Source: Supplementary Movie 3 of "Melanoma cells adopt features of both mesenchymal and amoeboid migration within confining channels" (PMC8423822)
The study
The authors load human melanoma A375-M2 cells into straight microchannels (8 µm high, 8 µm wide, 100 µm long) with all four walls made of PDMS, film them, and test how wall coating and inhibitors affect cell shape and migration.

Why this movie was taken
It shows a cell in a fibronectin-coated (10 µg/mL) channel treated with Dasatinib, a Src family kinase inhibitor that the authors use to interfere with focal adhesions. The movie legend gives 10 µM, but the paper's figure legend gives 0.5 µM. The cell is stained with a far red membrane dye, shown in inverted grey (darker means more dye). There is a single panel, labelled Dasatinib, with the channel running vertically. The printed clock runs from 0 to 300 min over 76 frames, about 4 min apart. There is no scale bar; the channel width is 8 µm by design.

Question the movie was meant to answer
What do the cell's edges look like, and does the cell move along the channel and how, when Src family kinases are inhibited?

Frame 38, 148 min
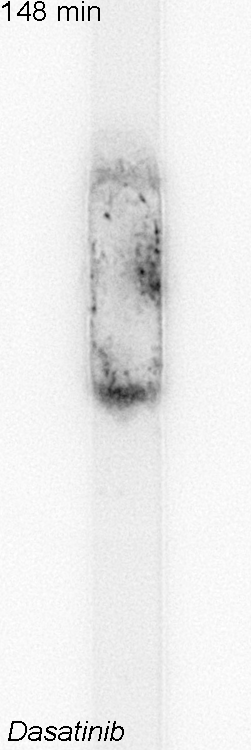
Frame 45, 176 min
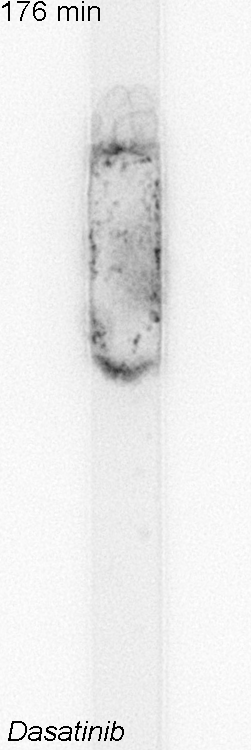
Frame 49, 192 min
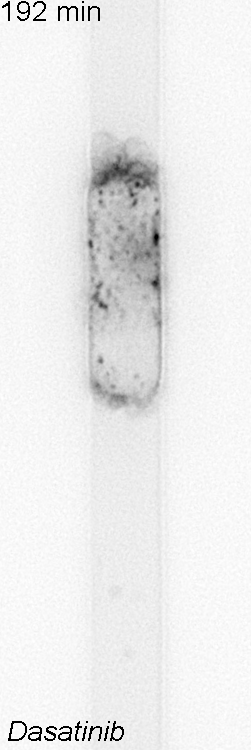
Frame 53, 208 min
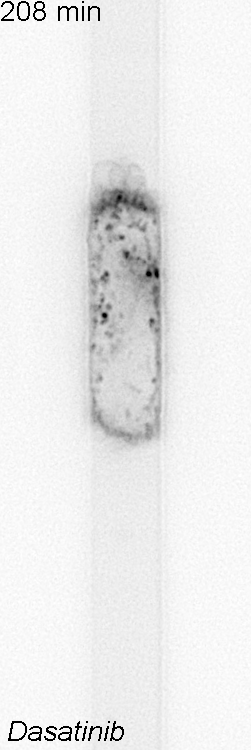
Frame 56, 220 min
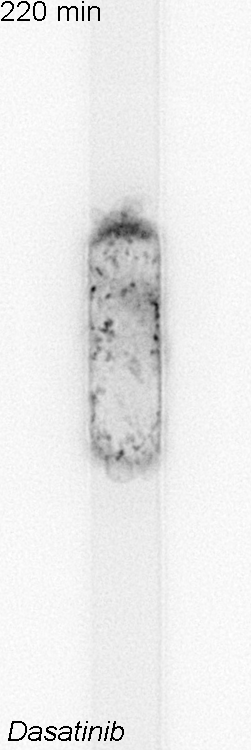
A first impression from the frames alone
Internal membrane stays nearly fixed to the wall while the cell ends move past it, then catches up. Frames: between about 148 and 176 min the cluster beside one wall stays at nearly the same place in the channel while the cell front gains roughly 3 µm. It again fails to follow the body at the first reversal. Between 256 and 272 min the condensed rod hardly moves in the channel while the front gains about 4 µm; it then jumps forward by 280 min. The cluster therefore drifts toward whichever end is trailing: from the front third toward mid-body by 160 min, back near the blebbing end by 204 min during the retreat, then to the rear third by 288 min. Inference: something near this wall is held stationary, as expected for cortex gripping the wall while the cell flows over it, or for a persistent adhesion that turns over slowly under Src inhibition. A plug simply pushed by pressure should carry its contents along, so this may be the movie's best clue about mechanism. Local wall drag on a passive plug remains an alternative.

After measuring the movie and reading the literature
Internal membrane cluster shifts within a confined cell
In one squeezed melanoma cell, a cluster of stained internal membrane twice stayed put in the channel for about half an hour while the cell moved past it, but it mostly travelled with the cell and a similar slip occurs in one cell in a channel meant to block adhesion, so a grip on the wall is not shown.

What is untested comes first: there is no marker for nucleus, Golgi, endosomes or cortex, and individual puncta could not be followed at 4-min sampling. Only the dye distribution is measured, in one Dasatinib cell.

This cell fills the channel as a plug, and a diffuse, punctate dye cluster lies beside the right wall. The first reader saw that the cluster can stay still in the channel while the cell passes. It does so in two episodes. Between 148 and 176 min the cell moves 2-3 µm and the cluster, under four definitions, -0.7 to +0.3 µm; between 244 and 272 min the body gains 6-9 µm and the cluster at most about 1 µm. The rear cap, little affected by front blebs, agrees. Texture correlation does not: its weak peaks lie at or above body speed in the second pause, but nearly as high at zero. It cannot decide.

The generalisation is wrong. In the first 140 min the cell travels almost 30 µm and the cluster about 26. At the reversal the body retreats about 3 µm and the cluster's median shifts about 2.5 µm the other way, partly because brightness redistributes. The final 'jump' is a return to body speed. Later it outruns the body at 204-224 min and lags at 280-300 min.

A grip on the wall is therefore not supported, though it is not excluded for the two pauses. In the single BSA cell, in a coating where the paper reports no focal adhesions, a wall-side cluster moves 4.6 µm backward while both ends advance almost 9 µm, and later follows the body. Fig. 3A shows no focal adhesions under Dasatinib. Friction without adhesion remains untested; a membrane dye says little about cortex.

My preferred reading, about 60%, is that internal membrane rearranges within the cell, possibly exchanging places with the nucleus: the dye-poor zone is behind the cluster early and in front of it late. That this zone is the nucleus is inference, and its outline is unclear around 244-276 min. Passive lag of contents, about 25%, may act alone or together with it.

The paper does not discuss the cluster; its montage stops at 36 min. The nearest opened paper, PMC7500656, scores Golgi ahead of or behind the nucleus during one-dimensional migration; PMC9179490 reports centrosome repositioning in channels. What remains new is only the setting. Organelle and nuclear markers with LifeAct at shorter intervals would settle it.

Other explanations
1. Passive lag of internal contents or circulation inside a plug: 25%. For: drift to the trailing end at 148-176 and 244-272 min, small cumulative lag in 0-140 min, BSA slip; cluster delayed by 1-2 frames (r about 0.7, broad). Against: little lag over the long first advance; backward motion of 4.6 µm in BSA needs more than lag.
2. Cortex or persistent adhesion holding that spot: 10%. For: near-zero speed in 2 pauses, not excluded for those intervals. Against: near-body speed at other times, no persisting punctum pattern shown, similar slip in the BSA cell, no focal adhesions reported under Dasatinib (Fig. 3A, one cell) or BSA (Fig. 4B). Cortical friction without adhesions is untested and BSA does not exclude it.
3. Artefact (bleb-shifted front, focus, redistribution): 5% for the whole effect. The rear cap and four cluster definitions agree; redistribution does contribute at frames 45-47.

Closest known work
Nearest, opened in passages: PMC7500656: Golgi and nucleus tracked in mammary epithelial cells on 10 µm collagen lines, Golgi scored ahead of or behind the nucleus at each time step. Same: organelle cluster changes front/rear order in one-dimensional migration. Differs: marked organelles, adherent lines, no blebs or channel.
PMC9179490 (opened in passages): Dictyostelium in 8 µm wide channels; centrosome behind the nucleus and repositioned. Differs: organism, marker, seconds.
PMC11068741 (opened in passages): related channel study in monocytes with the same dye; movement correlated with rear contraction, not leader-bleb cortical flow; passages returned do not describe an internal cluster.
PMC12307229 (abstract only): leukocytes in dense surroundings place the nucleus behind centrosome and organelles.
Left as new: only the setting, an unidentified dye cluster in a bleb-driven melanoma cell filling a channel, in one Dasatinib and one BSA cell.

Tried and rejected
End-of-profile tracking failed at frames with large blebs, replaced by a continuity tracker. Texture correlation: flat peaks that do not confirm the pauses, although a synthetic control worked. First BSA tracking lost the caps, redone with local peak tracking. Void position as a nuclear track: rejected, saturates. Lag correlation: peak too broad to use as strong evidence. Searches on lysosome position and confined bleb friction: no direct match.

